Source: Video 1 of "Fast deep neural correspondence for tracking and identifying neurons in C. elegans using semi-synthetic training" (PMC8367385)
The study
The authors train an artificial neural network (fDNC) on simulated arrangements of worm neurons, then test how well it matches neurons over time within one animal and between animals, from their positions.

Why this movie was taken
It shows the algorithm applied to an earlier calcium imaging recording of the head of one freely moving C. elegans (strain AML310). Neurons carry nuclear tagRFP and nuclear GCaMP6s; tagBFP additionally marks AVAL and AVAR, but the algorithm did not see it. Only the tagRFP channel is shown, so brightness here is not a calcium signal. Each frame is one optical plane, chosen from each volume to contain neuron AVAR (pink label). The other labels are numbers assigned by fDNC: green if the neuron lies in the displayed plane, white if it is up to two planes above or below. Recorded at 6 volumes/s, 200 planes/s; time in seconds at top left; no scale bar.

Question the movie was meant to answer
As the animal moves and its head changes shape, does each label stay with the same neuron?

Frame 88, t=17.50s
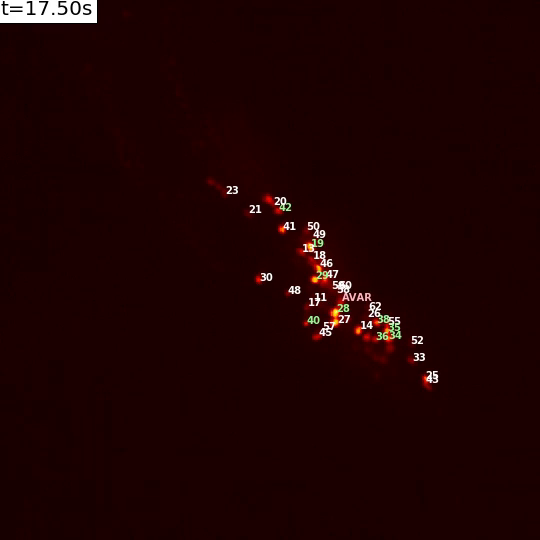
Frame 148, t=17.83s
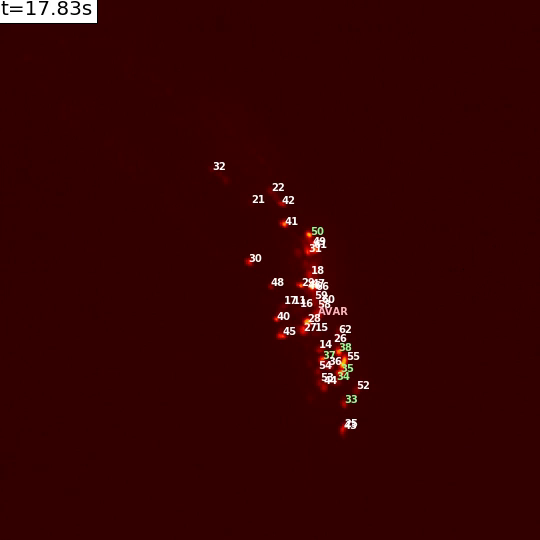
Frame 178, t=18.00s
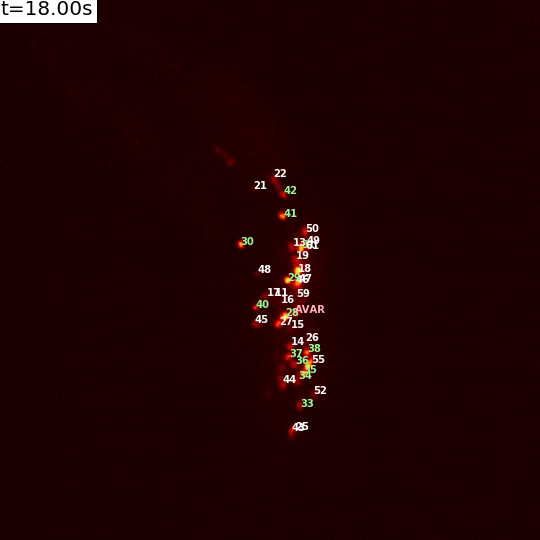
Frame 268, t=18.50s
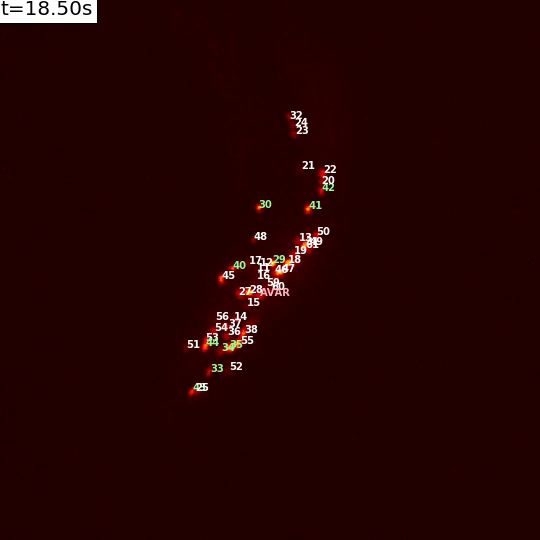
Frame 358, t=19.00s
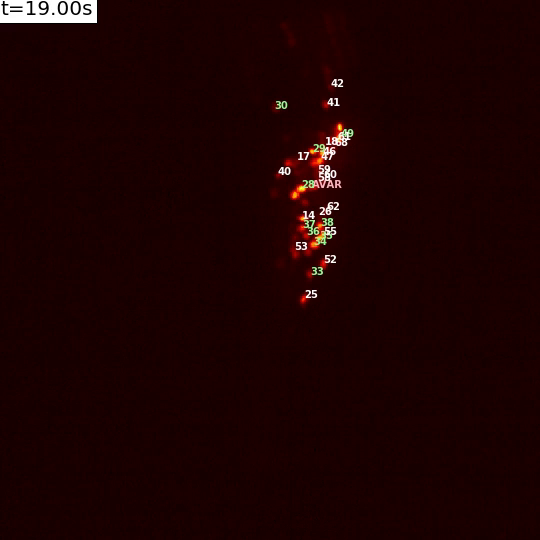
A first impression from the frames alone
Successive head sweeps get larger and longer. Seen in frames: the AVAR-to-25/43 direction turns back near 17.33, 18.5-18.7, 19.83 and 21.7-21.8 s and comes to rest by 24.5 s. By eye from the contact sheets, the sweeps between these points are about 90, 115, 200 and 270 degrees, lasting about 1.2, 1.3, 1.9 and up to 2.7 s. Mean angular speed rises much less than amplitude, so each sweep mainly lasts longer. In the last sweep the trunk-side file (41) also turns by roughly 200 degrees, so the neck itself is reoriented. Established knowledge: steady forward crawling has fairly constant head-swing amplitude, whereas reorientations include deep turns. Inference: the worm may be moving from small head swings into a large reorientation, perhaps because the signal that ends each swing arrives progressively later. Four sweeps in one animal cannot establish a rule, and whole-body rotation contributes.

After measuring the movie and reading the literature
Worm backs up, then makes a deep turn
The worm's head swings through larger and larger angles in this clip, but in all four swings more than half of the angle is the neck and body turning as the animal stops, backs up and enters a deep bend, a sequence already well described.

Whether this growth recurs cannot be tested: there is one animal, one reversal, four sweeps, no second movie, and the last bend is still open when the clip ends.

A worm can change where its head points by bending head on neck, or because the body behind it turns. Here both happen. The line from AVAR to the 25/43 end sweeps 94, 119, 200 and 273 degrees, so the reader's angles hold, rising in 3 of 3 comparisons. The durations, 1.34, 1.17, 2.00 and up to 2.67 s, lengthen in 2 of 3, and the last spans a 0.83 s gap in the clock.

In 4 of 4 sweeps the neck and trunk carry 57-84% of the angle, and about three quarters of the growth. The rest is head bend, and the evidence on it is mixed. Local peak to trough is 53, 52, 58, 77 degrees with labels and 43, 33, 33, 50 without. Taken between the reader's turning points, however, bend grows in order on 4 of 4 measures (22, 40, 48, 68 with labels). The three complete bend intervals, 2.0, 1.6 and 1.8 s, do not lengthen, but the last bend is held for at least about 2 s. So a real deepening and holding of the final bend is seen; a progressive delay of each swing is not shown.

What changes is the direction of travel. Before 18.4 s the head leads the distant trunk by 0.20-0.33 s; from 19 to 23 s the trunk leads by 0.07-0.23 s. Known imposed lags were recovered with the correct sign, though the effect is about one volume long and weaker near the neck. The paper's clock matches its Figure 3-figure supplement 1, where velocity crosses zero near 18.5 s, is about -0.09 mm/s near 20 s and returns to zero near 24 s, with AVAR calcium peaking near 23 s. A cluster of nuclei on the concave side of the last bend, in three volumes, is probably the worm's own tail; that, and the name omega turn, are inferences.

The sequence is known. Posture analysis describes deep turns as body wave plus head-curvature dynamics, with reversals contributing to reorientation, and the paper behind these data reports long reversals ending in omega turns at AVA peaks. The fDNC paper plots the reversal, not head angle.

A ramp of head bend within reversals is the one open point. The 10x posture images that accompany such recordings could test it over many reversals.

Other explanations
1. Progressive growth and delay of a head oscillator (reader's inference). For: sweeps 94, 119, 200, 273 deg; ordered bend change between turning points on 4 of 4 measures; long last hold. Against: complete intervals 2.0, 1.6, 1.8 s; local peak-to-trough flat for three half-cycles then larger; trunk carries about three quarters of the growth. About 0.1 as the main cause.
2. Real scaling of head bend within the reversal, adding to body rotation. For: 52, 58, 77 deg in the label measure and 61, 67, 85 against trunk, both ordered. Against: label-free 33, 33, 50 and 49, 49, 67, which rise only at the terminal bend. About 0.25 as an added contribution.
3. Camera rotation or wrong labels. Against: labelled and label-free axes agree and the shape deforms continuously. Below 0.03.
4. Continuous forward crawling with changing heading. Against: lag sign flip and negative published velocity. Below 0.03.
5. The bright cluster is another worm: not excluded; the main reading does not depend on it.

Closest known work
Nearest: PMC5030097 (opened): deep turn sequences are a superposition of body wave and head-curvature dynamics, a head swing precedes the omega pulse, and reversal, turn and post-turn all reorient the animal. Same: reversal, then deep bend while the wave continues. Differs: whole-body postures in many animals.
PMC8439659 (opened): its AML310 exemplar has many long reversals ending in omega turns at AVA peaks; probably this recording. No head-sweep series in the passages read.
PMC3614513 (opened): reversals of four or more body bends most often end in an omega turn begun by a steep ventral head bend. Differs: touch-evoked.
PMC11326294 (opened): SAA oscillations scale up through reversals; head-steering neurons set turn amplitude and help end reversals. Differs: scaling of neural activity, not head angle.
Left as new: only the split of head direction into trunk and head-on-neck parts for this one clip.

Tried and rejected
Claim in my first draft that only the last bend is larger: narrowed, because turning-point bend changes are ordered on 4 of 4 measures. Claim that the rhythm does not slow: narrowed to three complete intervals, since the fourth is open and at least about 2.0 s. Mirror (retrace) test about 18.5 s gave r = 0.989, but a smooth oscillation is mirror-symmetric near its extreme, so it is not evidence. A faint streak beyond the head tip at 20.17-20.33 s suits backing away from a mark, but its nature is unknown. Template matching of overlapping 25/43 failed, so tips were placed by eye on gridded crops and checked in overlays. One false bend value (24.67 s, wrong 41 match) was corrected in a check. Saturated high-gain views were replaced by background-subtracted images.

